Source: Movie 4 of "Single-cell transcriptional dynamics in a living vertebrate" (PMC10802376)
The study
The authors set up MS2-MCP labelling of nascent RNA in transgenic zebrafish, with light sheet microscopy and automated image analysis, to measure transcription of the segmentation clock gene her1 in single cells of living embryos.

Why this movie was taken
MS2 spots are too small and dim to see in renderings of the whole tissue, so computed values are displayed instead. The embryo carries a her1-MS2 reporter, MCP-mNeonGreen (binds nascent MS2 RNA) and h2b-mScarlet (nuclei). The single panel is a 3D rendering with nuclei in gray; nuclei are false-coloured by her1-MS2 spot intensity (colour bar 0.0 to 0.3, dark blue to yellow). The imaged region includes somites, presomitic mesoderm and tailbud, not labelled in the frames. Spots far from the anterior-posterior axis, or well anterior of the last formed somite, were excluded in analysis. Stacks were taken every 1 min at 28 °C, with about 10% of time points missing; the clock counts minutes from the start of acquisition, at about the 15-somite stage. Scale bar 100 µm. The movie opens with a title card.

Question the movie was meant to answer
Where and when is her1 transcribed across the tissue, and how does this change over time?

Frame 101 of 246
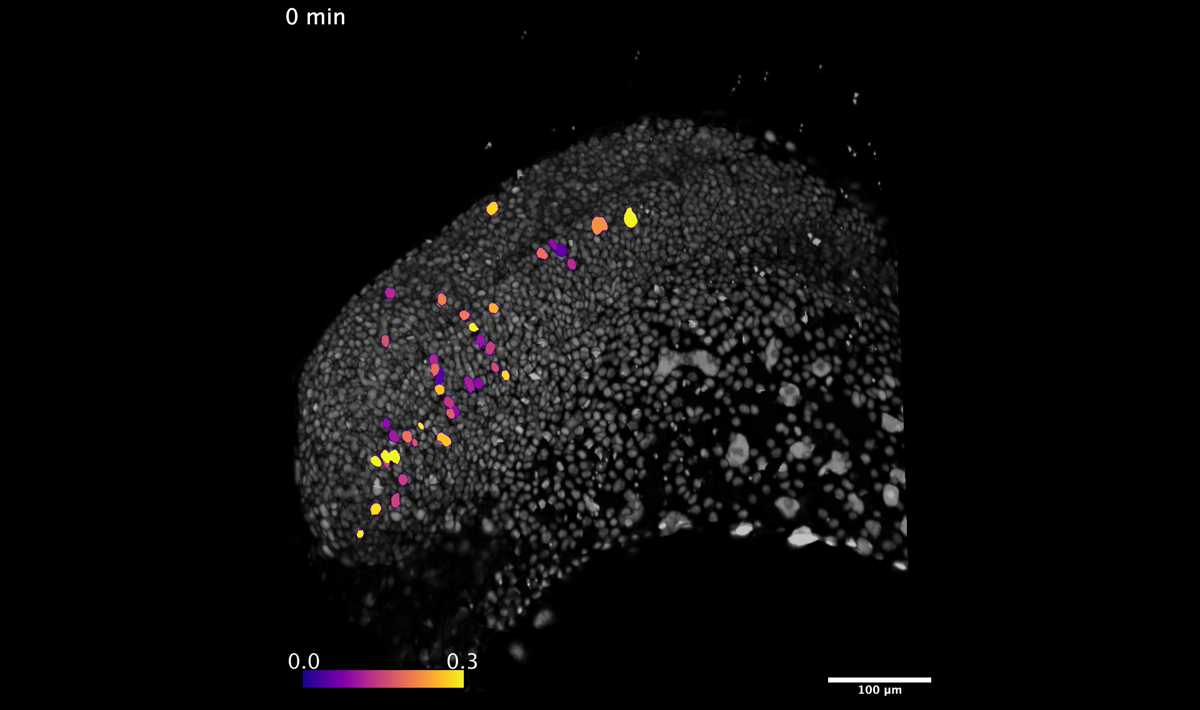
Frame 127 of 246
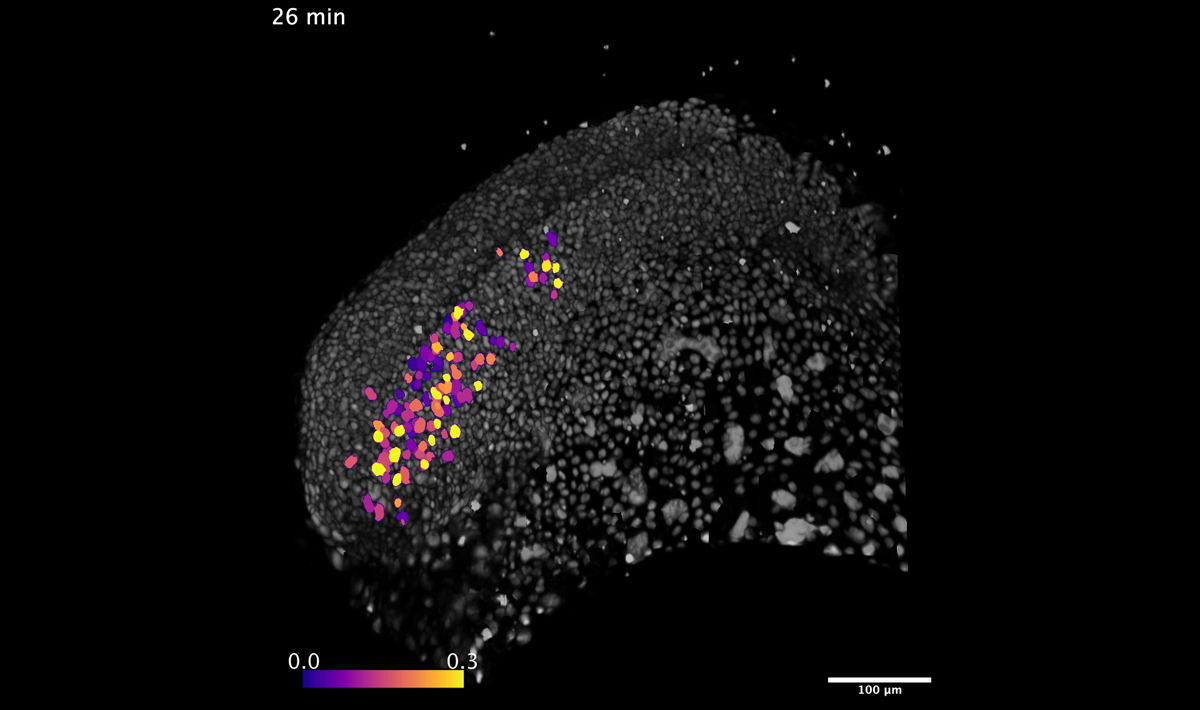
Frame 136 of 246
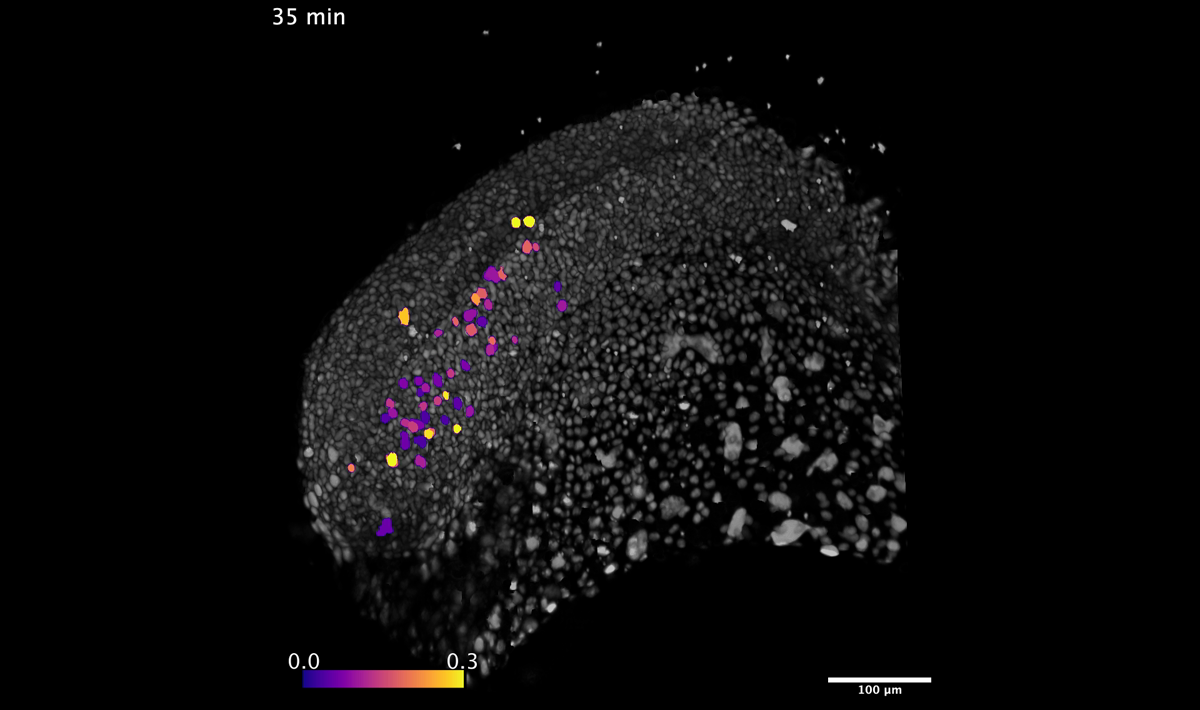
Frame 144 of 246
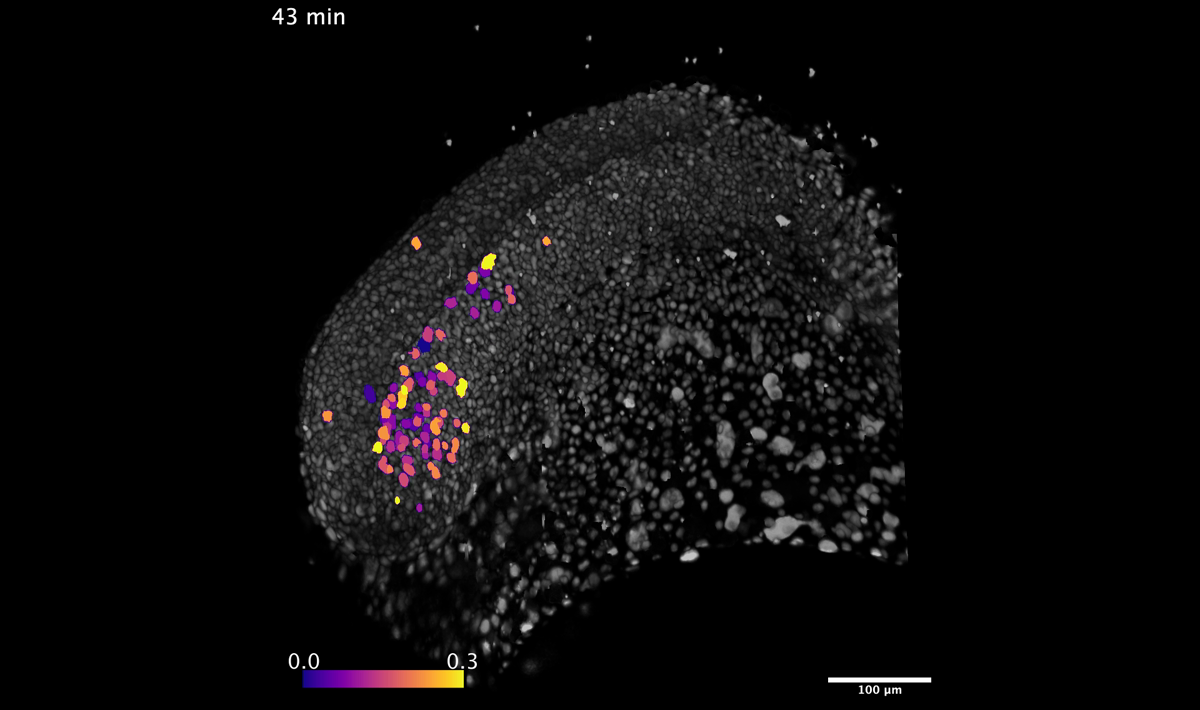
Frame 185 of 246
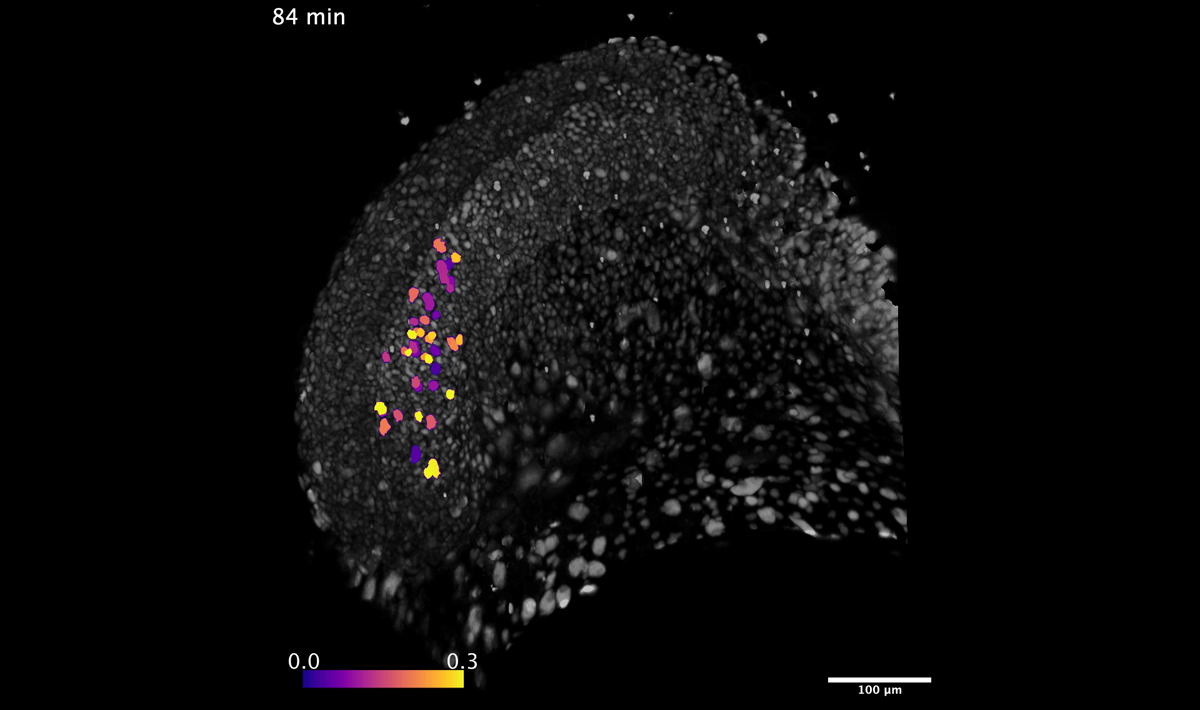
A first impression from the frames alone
Her1 signal returns at a fixed anterior site after the waves should have ended. Seen: in the sampled frames a strong signal sits at nearly the same far-anterior position at 0, 5, 12 and 19 min. A second nucleus beside it is on at 0 and 19 min but not at 5 min. The site is silent at 26 to 35 min, then a weak signal appears within a few micrometres of it at 40 and 47 min, with none at 43 or 54 min. The early objects also look larger than most active nuclei. Known: her1 transcription is expected to stop as cells leave the presomitic mesoderm. Inference: some arrested cells may keep bursting with falling amplitude, so termination would be a decaying burst probability, not a single last pulse. A merged nucleus, debris or a misassigned spot could give the same result, and identity across the gaps is not established.

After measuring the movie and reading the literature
Some anterior her1 signals return; cause untested
In one zebrafish embryo, two of four isolated nuclei ahead of the her1 waves were detected again after at least 12 minutes of silence, but the weak 40 and 47 minute signal was a different nucleus, and neither true transcription nor arrest of these cells could be checked.

Two decisive tests could not be run: the movie shows detector output, not raw MS2 spots, and somite boundaries were not mapped at the times the nuclei fired. No independent embryo was available.

her1 waves run forward through the presomitic mesoderm and end where a somite forms. The first reader saw isolated signals ahead of the waves, then silence, then a weak signal at 40 and 47 min, and proposed that arrested cells keep bursting with falling amplitude.

The signals are real features of the movie. Movie 6 keeps each nucleus painted after its MS2 signal stops, so identity can be followed. Four anterior objects were labelled. A is on for most of 0-20 min and is not detected again. C, the 40-47 min signal, carries its own label while A and B are still painted, and lies about 21 µm from where tissue tracking places A. The proposed return of the early nucleus is therefore wrong.

Returns do occur, in two of four objects. B is on at 13-20 min and again at 49-50 min. Its paint is continuous and tissue tracking predicts its place within a few pixels. D is on at 7-13 min and again at 28-31 min; its identity is less secure because paint is missing at one frame and the label shifts soon after. I had first treated D's return as another object; that was an error, and it weakens my earlier negative reading. Neither return is weaker than the earlier signal, although the display saturates.

Whether these cells had arrested is unknown. On the authors' axis, A, B and D lie about 46, 80 and 24 µm posterior to the last formed somite early in the movie (2D projection). A last pulse there would be ordinary: in Her1 protein imaging most cells of a somite peak last in the prospective somite.

The paper gives a competing cause. MCP background and false detections rise in formed somites, and only spots more than 40 µm anterior to the last somite are removed. Nuclei can be swapped or merged. Bright bodies lie near A, B and C, but their enrichment is weak. All four anterior detections vanish in one step at 21 min, which may be processing, yet D's later return argues against a simple cutoff.

I give false or misassigned late spots about 50%, real bursts in cells of the forming somite about 35%, and bursting after arrest about 10%. A comparison with wave-region nuclei failed, so the return rate has no control. Raw images at B and D would decide.

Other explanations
1. Real bursts in cells of the forming somite, which have not yet finished their last clock cycle or two: about 35%. For: 3 of 3 objects placed on the axis at 0-7 min lie posterior to the labelled last somite; B's 28 min gap is near the 30 min period; B and D keep their labels. Against: D's gap (about 14 min) is half a period; returns last 2-3 frames; no raw spot seen.
2. Arrested cells keep bursting with falling amplitude: about 10%. For: 2 of 4 labelled objects return. Against: amplitude does not fall in 0 of 2 excepted, i.e. neither returning object is weaker; A does not return over about 28 min; C is a different nucleus; arrest is not shown; no detection at the site after 54 min.
3. Movement or a label swap makes different cells look like one: about 5% for B, higher for D. For: documented swaps, D's paint is missing at frame 130 and its label shifts at 134. Against: paint continuity and tissue tracking for B.

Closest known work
Nearest opened: PMC11643631 (passages). All 233 backtracked cells of one somite expressed Her1-YFP and most made their last peak in the prospective somite S-1. Same: single-cell timing of arrest in the embryo. Differs: protein reporter, which smooths short bursts. Left as possibly new: brief transcriptional re-detection in 2 of 4 anterior objects, cause untested.
PMC10802376 (source, opened): same data; warns of false positives here.
PMC5989725 (opened, passages): her1/her7 transcript noise rises from posterior to anterior; fixed tissue, no tracking.
PMC10102234 (not opened, abstract): Ripply removal of Tbx6 leads to cessation of clock gene expression.

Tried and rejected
- A as source of the 40-47 min signal: rejected by simultaneous labels and a 21 µm offset from tissue tracking. My automatic follower listed A as on at 45-53 min; this was a jump to C after the two painted areas merged at frames 142-144. A check lists A separately at 45-49 min, unlit.
- Comparison with wave-region nuclei for how often labels return after silence: failed, no label met the criteria (0 followed), so the anterior return rate has no control.
- Cutoff step at frame 122: open, contradicted by D's later return.
- Large size as proof of merging: not decisive.
- Compact bodies as the cause: weak enrichment only.
- Amplitudes: limited by saturation at 0.3 and colour inversion.

